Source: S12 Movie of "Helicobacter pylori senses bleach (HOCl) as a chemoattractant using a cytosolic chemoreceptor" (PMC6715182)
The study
The authors test whether and how the stomach bacterium Helicobacter pylori responds to hypochlorous acid (HOCl, bleach), an oxidant made by neutrophils, using purified chemotaxis proteins and films of live swimming bacteria.

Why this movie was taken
It is a point-source micropipette assay in which the source is also taken away. Wild-type H. pylori strain PMSS1 swim in liquid medium at 37°C. A fine glass micropipette holding 10 mM HOCl in 500 mM phosphate buffer (pH 6.7) delivers a very gentle flow, described as too low to push the bacteria, and is later removed. No pipette is obvious in the first or last frame; the times of insertion and removal are not given. Single panel, unstained, greyscale transmitted light, 40× objective; there is no fluorescent marker. Recorded at 30 frames per second, though many stored frames are repeats. The printed clock runs from 19:01:59 to 19:03:28 (about 89 s). Scale bar 10 µm.

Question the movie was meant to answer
Does the number or distribution of bacteria in the field change with the presence or absence of the HOCl source, and if so how and how quickly?

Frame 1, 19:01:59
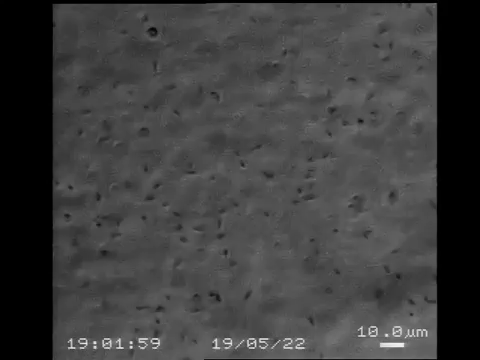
Helicobacter pylori is a helical rod a few micrometres long, driven by a bundle of sheathed flagella at one pole. From other work, its chemoreceptors (TlpA, TlpB, TlpC and the cytosolic TlpD) act through CheW and the kinase CheA to set phosphorylation of CheY, which makes the flagellar motors reverse. A cell navigates by changing how often it reverses as its surroundings improve or worsen, so a population can redistribute within seconds. In the stomach these bacteria live beside neutrophils, whose myeloperoxidase makes HOCl. The pipette mimics such a local source: cells could flee it, gather at it, ignore it, or be damaged and stop swimming. Taking it away tests whether any response depends on the continuing gradient.

The population now looks unstimulated. Dozens of bacteria are spread through the field as short rods, commas and dots, probably cells lying at different angles and depths, with fainter ones out of focus. They point in many directions, and although they are patchy, somewhat denser in places, they form no focal cluster or cleared zone, and no pipette is evident. This is the baseline for later density; one still frame cannot show which cells are swimming.

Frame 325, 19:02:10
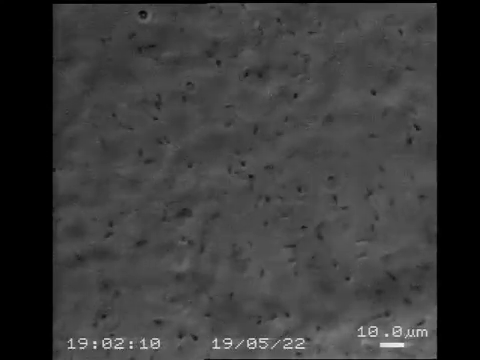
The bacteria are still swimming and exploring, with no detectable collective response. Individual cells cannot be matched between views two seconds apart, while a round, apparently non-motile particle shifts by only about 8 µm over the whole 11 s. Bulk drift is therefore slow, so flagellar swimming, with cells also entering and leaving the focal plane, best explains the turnover. That answers what the single opening frame could not: much of this population is motile.

Cells remain scattered at roughly the starting density. Small groups appear and dissolve within seconds, as expected from crossing paths, and no cleared zone or lasting cluster forms. Arrivals and departures are probably near balance, with the CheA–CheY pathway at its baseline reversal rate.

A pale, blurred, shifting feature appears in the lower central region from about 19:02:04. It may be the pipette approaching above the focal plane, but no tip is resolved, so HOCl exposure cannot be assumed.

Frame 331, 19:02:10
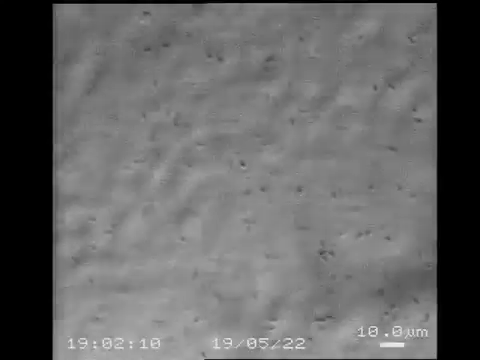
The bacteria probably did not change behaviour here. Fewer are distinct, especially toward the lower left, but this happens within a single clock second as the whole field brightens and loses contrast. The round, non-motile particle near the upper edge also loses its crisp ring, and a swimming response could not cause that. Altered light or focus, plus compression smearing, therefore explains much of the apparent loss, so this drop cannot be counted as flight from HOCl or as killing.

Cells remain scattered across the field, still patchy, including several small groups toward the lower right, with no cleared zone centred on a point. Real swimming may contribute to the rearrangement: in other work H. pylori covers tens of micrometres per second, enough to scramble local positions in this time. The optical disturbance may come from the pipette being positioned, but no tip is resolved. Whether CheA–CheY signalling has changed must be judged once contrast settles.

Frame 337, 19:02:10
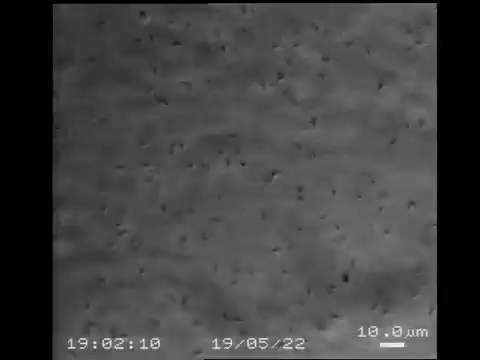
The population still shows no response to HOCl: well-separated bacteria are distinct throughout the field again, including the lower left where they seemed to vanish. The clock has not advanced a second, and the field is about 160 µm across. Cells swimming tens of micrometres per second, as reported elsewhere, could not empty and refill it that fast, and killed cells would not come back. The recovery, with the round particle near the upper edge also sharpening, supports the earlier reading that the loss was optical; illumination is now dimmer than before, so contrast has not fully settled.

Most cells occupy new positions and point in varied directions, consistent with ongoing swimming, while a few specks, including one near the centre, stay put and are probably stuck cells or dirt. No cluster or cleared zone has formed and no pipette tip is resolved, so CheA–CheY signalling is probably still at baseline. This scattered distribution is a better reference for later density than the washed-out view.

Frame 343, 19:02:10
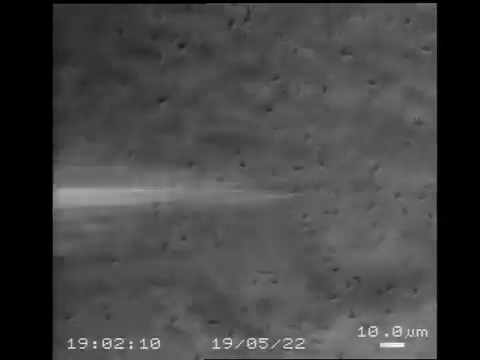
The bacteria now have a chemical source among them: the pipette has entered from one side, its blurred end reaching near the field centre. This supports the earlier guess that pipette positioning caused the optical disturbance. If HOCl is leaving the opening, a molecule this small should diffuse about 10 µm in well under a second and tens of micrometres in a second or so, so nearby receptors are probably just starting to meet a gradient.

No collective response is clear yet. Several cells remain within roughly 10 to 15 µm of the blurred end, with neither a ring of clearance nor a cluster. Cells look sparser on the pipette side than beyond it, but glare and smearing hide cells there and the clock is still in the same second, so this is not evidence of flight.

Insertion itself stirs the fluid. The round, non-motile particle, if the defocused ring is the same object, is carried about 7 µm away from the incoming pipette within a fifth of a second, as fast as a cell swims. Specks above and below the shaft hold position, but these are probably stuck to the glass. Cells that have changed places may therefore have been pushed as well as swimming.

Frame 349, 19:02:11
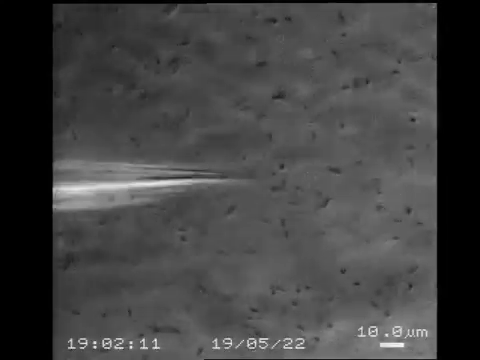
The bacteria are still swimming around the newly arrived source without a detectable collective response. Several cells lie about 10 µm beyond the pipette's visible end, and others are scattered above, below and ahead of it, forming neither a cleared halo nor a tight cluster. Cells are also distinct again above the shaft, supporting the view that glare and smearing hid some on the pipette side.

The gradient has probably not settled. The visible end now looks sharper and lies roughly 20 µm farther back than before, so the pipette is still being positioned or focused. Any escaping HOCl would therefore reach cells from a shifting source, giving receptors little time to compare concentrations along a swim.

The round, non-motile particle is carried several micrometres farther in the same direction as before, so fluid stirred by the insertion is still moving cells as well as carrying them past the opening. With well under a second elapsed, the lack of redistribution does not yet mean indifference to HOCl.

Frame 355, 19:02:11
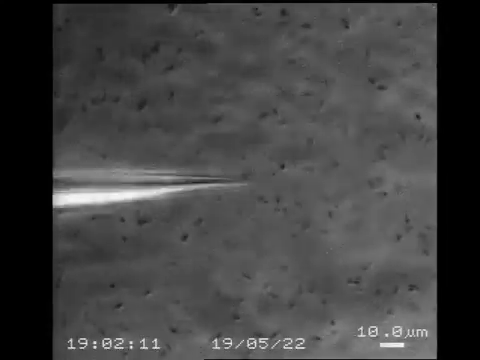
The bacteria are still mixing around the source, with no detectable flight or gathering. Cells remain roughly 5 to 15 µm ahead of and below the pipette's visible end, and others are scattered beyond it. Several are distinct just below the shaft, where the pipette's pale flank has narrowed, so cells coming into view there cannot be read as attraction.

The visible end has shifted only about 3 µm but still fades out as a blur, so the true opening, and with it the centre of any gradient, is not yet located. Emission itself is not visible. In a fifth of a second each cell has had time for little more than a short run, too little for altered CheA–CheY signalling and reversals to reshape the population.

The round particle pushed along during insertion has almost stopped, so the stirred fluid is coming to rest and swimming again accounts for most of the cells' changes of place. Their varied orientations and the lack of an outward-swept pattern agree with that, though two specks that hold position may simply be stuck to the glass.

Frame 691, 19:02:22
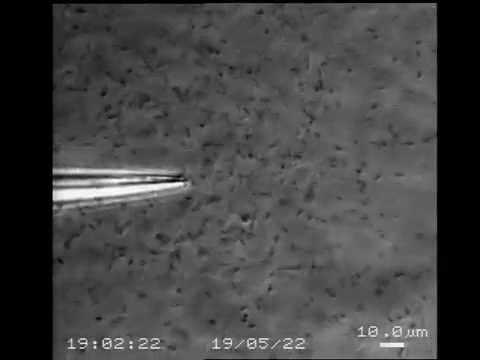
The bacteria are now gathering around the source, the first collective response in this movie. The pipette comes to rest in sharp focus about 20 µm behind its earlier blurred end, and cells are still scattered at 19:02:12. From 19:02:13 they become steadily more crowded ahead of, above and below the tip, and by 19:02:22 they are nearly twice as dense as before within about 45 µm of it. The far side is sparser than this cloud but has gained cells too, by roughly a quarter, so recruits are arriving from outside the field rather than merely shifting within it. Focus sharpened early, but it cannot explain a rise that continues while the pipette looks unchanged.

Outward flow would disperse cells, not draw them in, so biased swimming is the likelier cause. Probably the receptors lower CheA activity as cells approach, leaving less phosphorylated CheY. In other work on this strain an attractant cuts the backward-pulling mode of swimming and favours the faster forward one [PMC7834020], which would lengthen inward runs. The phosphate buffer is an unlikely attractant, because a buffer-only pipette gathers no crowd in the companion film of this strain. Most cells keep changing places, arguing against mass killing or trapping of immobilised cells.

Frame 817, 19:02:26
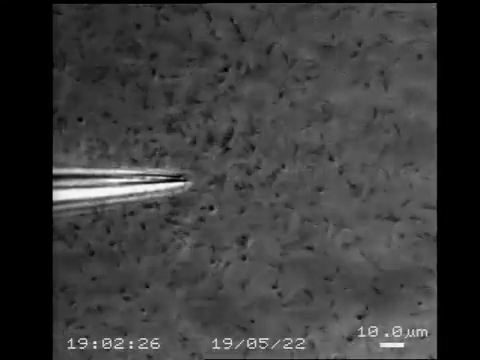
The bacteria keep their gathering around the HOCl source and are still adding to it: over these four seconds the number of distinct cells rises by nearly a tenth, close to the tip and on the far side alike. The cloud grows without tightening, so its density relative to the surroundings hardly changes, as if its shape is already set while recruits keep arriving from beyond the field. The tip stays fixed, and cells remain crowded above, below and ahead of it, with the far side sparser but never empty.

Small clumps form and break up within a second, and cells come and go just beyond the tip, so neither a lasting cleared halo nor a growing plug develops. Cells probably overshoot the source, reverse as conditions worsen, and return while others leave. *H. pylori* lacks the CheR and CheB enzymes that adapt receptors in *E. coli* [PMC11237671], so how it would adjust to a sustained gradient is less clear.

Continued turnover close to the tip shows that many cells there still swim. Diffusion and reaction with the medium probably dilute HOCl far below the pipette's 10 mM, although damage to individual cells cannot be excluded.

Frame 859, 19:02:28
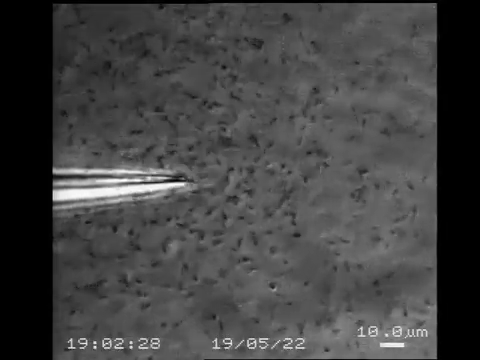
The bacteria keep their gathering around the HOCl source, and it may have thickened slightly, though in two seconds the gain is no larger than the second-to-second fluctuation. The pipette stays fixed while the densest patch wanders, first above and ahead of the tip, then ahead of and below it about a second later. Cells now crowd a zone roughly 15 to 45 µm from the tip, and the far side stays sparser.

That shifting pattern within a persistent cloud fits the earlier idea of constant exchange: individual cells probably overshoot, reverse and return, so the crowd lasts although its members keep moving. Their mixed orientations also speak against trapping in a flow.

Few cells lie immediately in front of the opening now, but some were within a few micrometres of it less than a second earlier, so this is not evidence of repulsion at the highest HOCl. Whether the gathering needs a continuing gradient remains untested until the source is withdrawn.

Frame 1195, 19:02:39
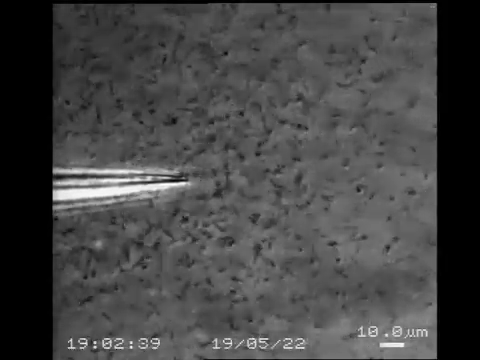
The bacteria have sustained their gathering for about 20 seconds now and are still slowly adding to it. Between 19:02:28 and 19:02:39 the number of distinct cells rises by roughly another tenth, to nearly double the starting number, and the rise is levelling off. Density within about 45 µm of the fixed tip is a little over twice what it was before the pipette arrived. At swimming speeds reported elsewhere, randomly moving cells would leave such a cloud within several seconds, so its persistence implies that the swimming bias is continually renewed.

A small molecule should settle into a near-steady gradient over this distance in a few seconds, so the slower growth probably reflects cells still arriving from outside the field, with departures now close to matching them. Cells come within about 15 µm of the opening and keep changing places, so neither lasting avoidance nor widespread loss of motility is evident.

The cloud is not symmetrical: cells remain common alongside the shaft and sparser at similar distances on the far side. The starting population was close to even, so that is not simply inherited patchiness, though a tilted focal zone or slight flow could contribute. The far side has itself gained about half again, so the attraction probably reaches past the field's edge.

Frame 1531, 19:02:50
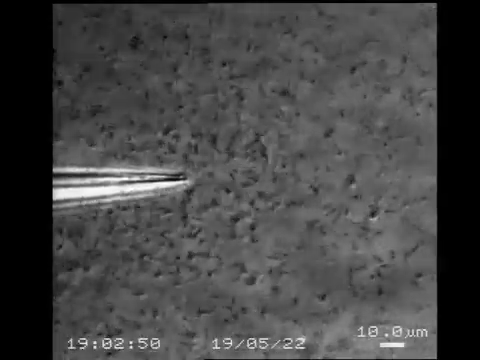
The bacteria keep renewing their gathering around the HOCl source, now for about 30 seconds. Growth ends early in this interval: after about 19:02:42 the crowd neither tightens nor disperses, and cells near the tip stay at a little over twice their starting density. Arrivals and departures now balance. The far side remains sparser, though never empty.

A pale, apparently non-motile particle below the shaft drifts away from the tip, back along the shaft, at roughly 2 µm per second before disappearing. If it reports local flow, that flow is far slower than swimming speeds reported elsewhere and does not converge on the tip, so it cannot explain the gathering. It may add to the excess of cells beside the shaft.

Some cells come within a few micrometres of the opening, and positions keep changing, so neither lasting avoidance nor widespread loss of motility is seen. The attraction has not faded, but persistence alone cannot show whether receptors adapt: adapting bacteria also stay gathered in a maintained gradient.

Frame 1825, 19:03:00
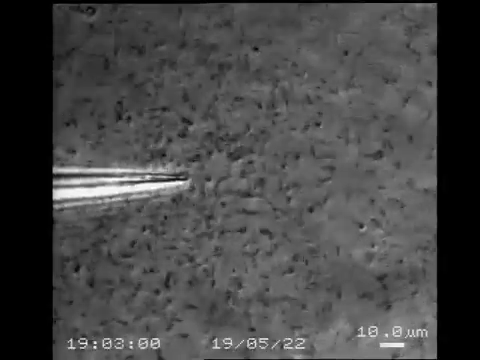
The bacteria are still gathered around the HOCl source, now for about 40 seconds, and the cloud has neither tightened nor faded beyond its usual fluctuation. The tip stays fixed, small clumps come and go, and the numbers ahead of, above and below it each stay nearly constant from second to second. The far side remains sparser but populated.

The cloud is much wider than a single unstimulated run. In other work this strain reverses about every 0.3 seconds while swimming 25 µm per second or more, so a run covers only about 10 µm [PMC7834020]. One overshoot past the tip therefore cannot account for a cloud about 50 µm in radius. Its looseness more likely reflects many short runs weakly biased over a shallow, extended gradient, perhaps with attractant-lengthened runs carrying cells farther.

The few cells directly before the opening at the end do not show repulsion, since several were there two seconds earlier. That continuing exchange also argues against broad oxidative paralysis, though sublethal damage would be invisible here. Dependence on the source still awaits its removal.

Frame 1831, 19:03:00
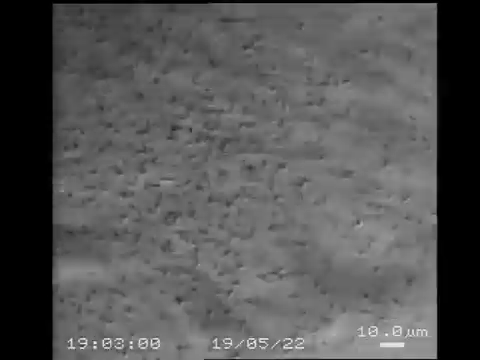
The bacteria have just lost their focal source: within this clock second the pipette leaves the focal plane, yet the gathering remains. Cells are still numerous above, below and ahead of where the tip lay, and the far side is still sparser. This begins the removal test, but too little time has passed for swimming to disperse a cloud about 50 µm in radius.

HOCl already in the medium should spread over that distance within a second or a few, and reactions would consume some of it. Receptors probably still meet a fading, perhaps stirred, gradient. A pale blur near the left edge may be the retreating pipette, so delivery may not have stopped completely.

Cells now visible along the former shaft were probably partly hidden by it, so they do not show fresh recruitment. Contrast has dropped and many cells look smeared lengthwise, so small density changes and shared orientation cannot yet be read as behaviour.

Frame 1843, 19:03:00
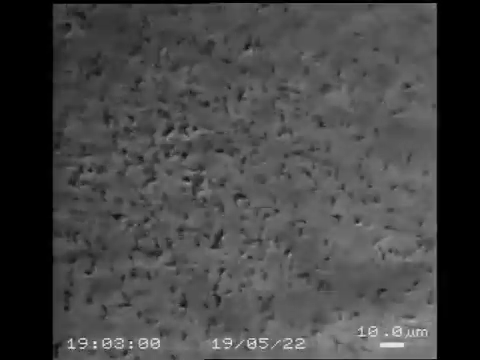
The bacteria still hold the crowd they built around the source, but they have probably now lost its supply. The pale blur at the left edge has gone, supporting the reading that it was the retreating pipette. In the half second or so since the tip left, a cell swimming 25 to 45 µm per second could cover at most some 10 to 20 µm even without reversing, so the crowd's survival shows the slowness of dispersal rather than any continuing attraction.

Withdrawal also drags the medium. The round, non-motile particle near the upper edge reappears about 12 µm from where it lay before, back along the pipette's path and toward it. Cells were probably carried with it, so the crowd's shift toward the pipette's side, and perhaps part of the earlier lengthwise smearing, reflect moving fluid rather than a collective turn.

Cells are numerous from the left edge to beyond the former tip position and sparser on the far side. More are distinct toward the lower left, but contrast has recovered there and the glare has cleared, so this is not recruitment. Cells again point in varied directions.

Without fresh HOCl, diffusion and reaction should flatten the gradient, removing the cue that biases reversals. If the crowd depends on that cue, it should thin over the next seconds.

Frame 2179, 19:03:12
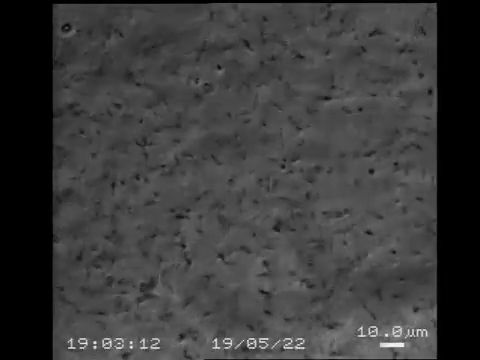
The bacteria have lost their gathering within about 12 seconds of losing the source, so the crowd depended on continued delivery from the pipette. Cells first spread outward: by 19:03:02 to 19:03:04 they are numerous across the field, including the formerly sparse far side, although better contrast exaggerates that early rise. From about 19:03:06 numbers fall near the old tip position, and by 19:03:12 density there barely exceeds that on the far side. The evenness of the first seconds has returned, but not the numbers: the field still holds roughly half again as many distinct cells as before the pipette arrived, so the recruits have spread out but mostly not yet left. Lighting is steady during this decline and a round particle near the upper left edge stays recognisable, so optics alone are unlikely to explain it.

Probably the HOCl gradient flattened within seconds, CheA–CheY signalling drifted back to baseline, and unbiased runs and reversals carried cells away. The focal crowd fades about as fast as it first appeared, as expected if swimming limits both. Cells keep changing places, arguing against mass killing or paralysis, although stirring during withdrawal may have helped scatter them. Removal also stopped the phosphate buffer, so this test alone cannot assign the attraction to HOCl; the failure of a buffer-only pipette to gather this strain in a companion film does point to it.

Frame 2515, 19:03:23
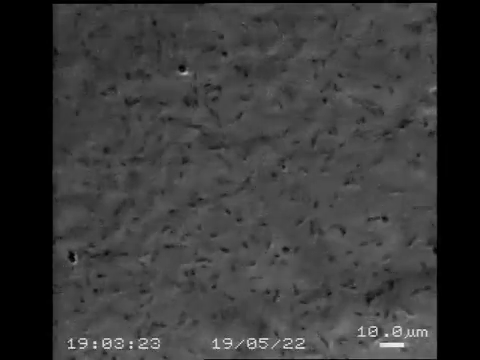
The bacteria remain dispersed about 23 seconds after losing the source, so the end of the gathering looks lasting rather than a brief dip. Cells fill the field at nearly the same density everywhere. Small clumps form near the middle and lower part, but each breaks up within about two seconds and none marks the old tip position. The population is probably back to unbiased runs and reversals, with CheA–CheY signalling near baseline and no lingering pull toward the former source.

Distinct cells still outnumber those before the pipette arrived by about half, with little change over this interval. Better contrast may inflate the difference, but it fits recruits from outside the field that now leave only slowly, because an even population has no gradient of numbers to drain it.

Most cells keep changing places, while a speck near the centre stays put and the round particle near the upper left edge creeps out of view at only about a micrometre per second or less. Swimming therefore still best explains most of the turnover. This again argues against widespread paralysis, but mixing has brought in cells from outside the field, so continued motility cannot show that every HOCl-exposed cell escaped damage.

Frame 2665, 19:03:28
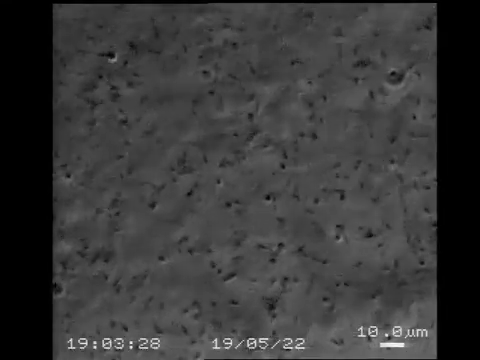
The bacteria stay dispersed to the end, about 28 seconds after the source left, with no renewed crowd at the old tip position. Small clumps change from second to second, and density is even across the field, as expected if CheA–CheY signalling is near baseline. It is still about half again that before the pipette arrived, though sharper contrast may exaggerate this.

Two larger particles near opposite edges drift at about 3 µm per second in clearly different directions, so there is weak fluid motion but no uniform stream, while small specks near the centre stay put, probably stuck. One refractile particle behaves differently. It can be followed as a single object throughout: it pauses and meanders, then for two seconds travels a smooth looping arc at about 30 µm per second, within the swimming range reported for this strain [PMC7834020], and ends with a dark rod trailing close behind it. A swimming cell is probably pushing or carrying it.

Overall, the local crowd took shape in roughly 10 seconds, went on growing for another 20, lasted until the pipette left and dispersed within about 12. That fits reversible attraction to the pipette's contents. Buffer alone gathers no crowd of this strain in a companion film, which points to HOCl; this film cannot identify the receptor.

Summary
*H. pylori* navigates by adjusting how often its flagellar motors reverse. From other work, chemoreceptors control CheA, which phosphorylates CheY to promote reversals. At 19:01:59 the bacteria are evenly scattered, and by 19:02:10 their turnover shows that many are swimming. The pipette enters during 19:02:10, briefly pushing fluid ahead of it, and comes to rest by about 19:02:12 with no visible response. From 19:02:13 cells gather, and by 19:02:22 a loose cloud reaching roughly 50 µm from the tip is nearly twice as dense as before. Probably, approaching cells reverse less, which prolongs inward runs. The cloud's shape is then set, but numbers go on rising across the whole field until about 19:02:40, when distinct cells have roughly doubled. After that it holds steady while cells come and go, so arrivals and departures balance. The pipette leaves during 19:03:00 with the crowd still in place, dragging some fluid with it. Cells then spread across the field, and by 19:03:12 density is even again. It stays even until 19:03:28, as expected if the gradient has flattened, but about half again as many cells remain as at the start.

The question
The movie answers the distribution question clearly and the cause partly. A local crowd forms within about 10 seconds of the source's arrival, the number in the field keeps growing for about 20 more, and the crowd evens out within about 12 seconds of removal. Compare the scattered cells at 19:01:59, the crowd at 19:02:28, the plateau at 19:02:50, its brief survival at 19:03:00 and the even population at 19:03:28. The number has not returned to its starting level by the end. Exact counts are uncertain because focus, lighting and compression change which cells are distinct, especially near insertion and removal, and stirring during withdrawal may have aided dispersal. Attraction fits better than flow or trapping. This film alone cannot exclude the buffer, but a companion film of the same strain shows no gathering at a buffer-only pipette, and phosphate buffers close to the medium's pH drew no response in earlier work [PMC5245789]. This film cannot identify a receptor. In companion films of another strain, cells lacking CheA or TlpD do not visibly gather at HOCl, which fits a chemotactic response, although few *tlpD* cells were in view.

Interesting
1. The cloud stays loose, and while it persists the far side gains cells too, by about two-thirds. Recruits must therefore come from beyond the field, and the attraction probably reaches farther than the visible crowd. This strain reverses about every 0.3 seconds in other work [PMC7834020], so single overshoots of about 10 µm cannot set a 50 µm cloud; weak bias over many runs, or slow or absent adaptation, might. The growth is clear, the mechanism a guess. Tracking reversals against distance from the tip in a wider field, in wild type and mutants lacking the CheV coupling proteins, would test it.

2. Cells come within micrometres of a pipette loaded with 10 mM HOCl, and turnover there continues. They may tolerate the oxidant, or diffusion and reactions with the medium may keep exposure low. I am fairly confident that motility persists, but not about the dose. An HOCl-sensitive dye, single-cell tracking and viability assays after exposure would separate these.

3. In the last seconds a single refractile particle meanders, then travels a smooth looping arc at about 30 µm per second and ends with a dark rod close behind it. Drifting particles nearby move ten times more slowly, so a swimming bacterium is probably pushing or carrying it, though attachment is not resolved. Faster, uncompressed imaging with added beads, comparing motile and non-motile strains, would test this.

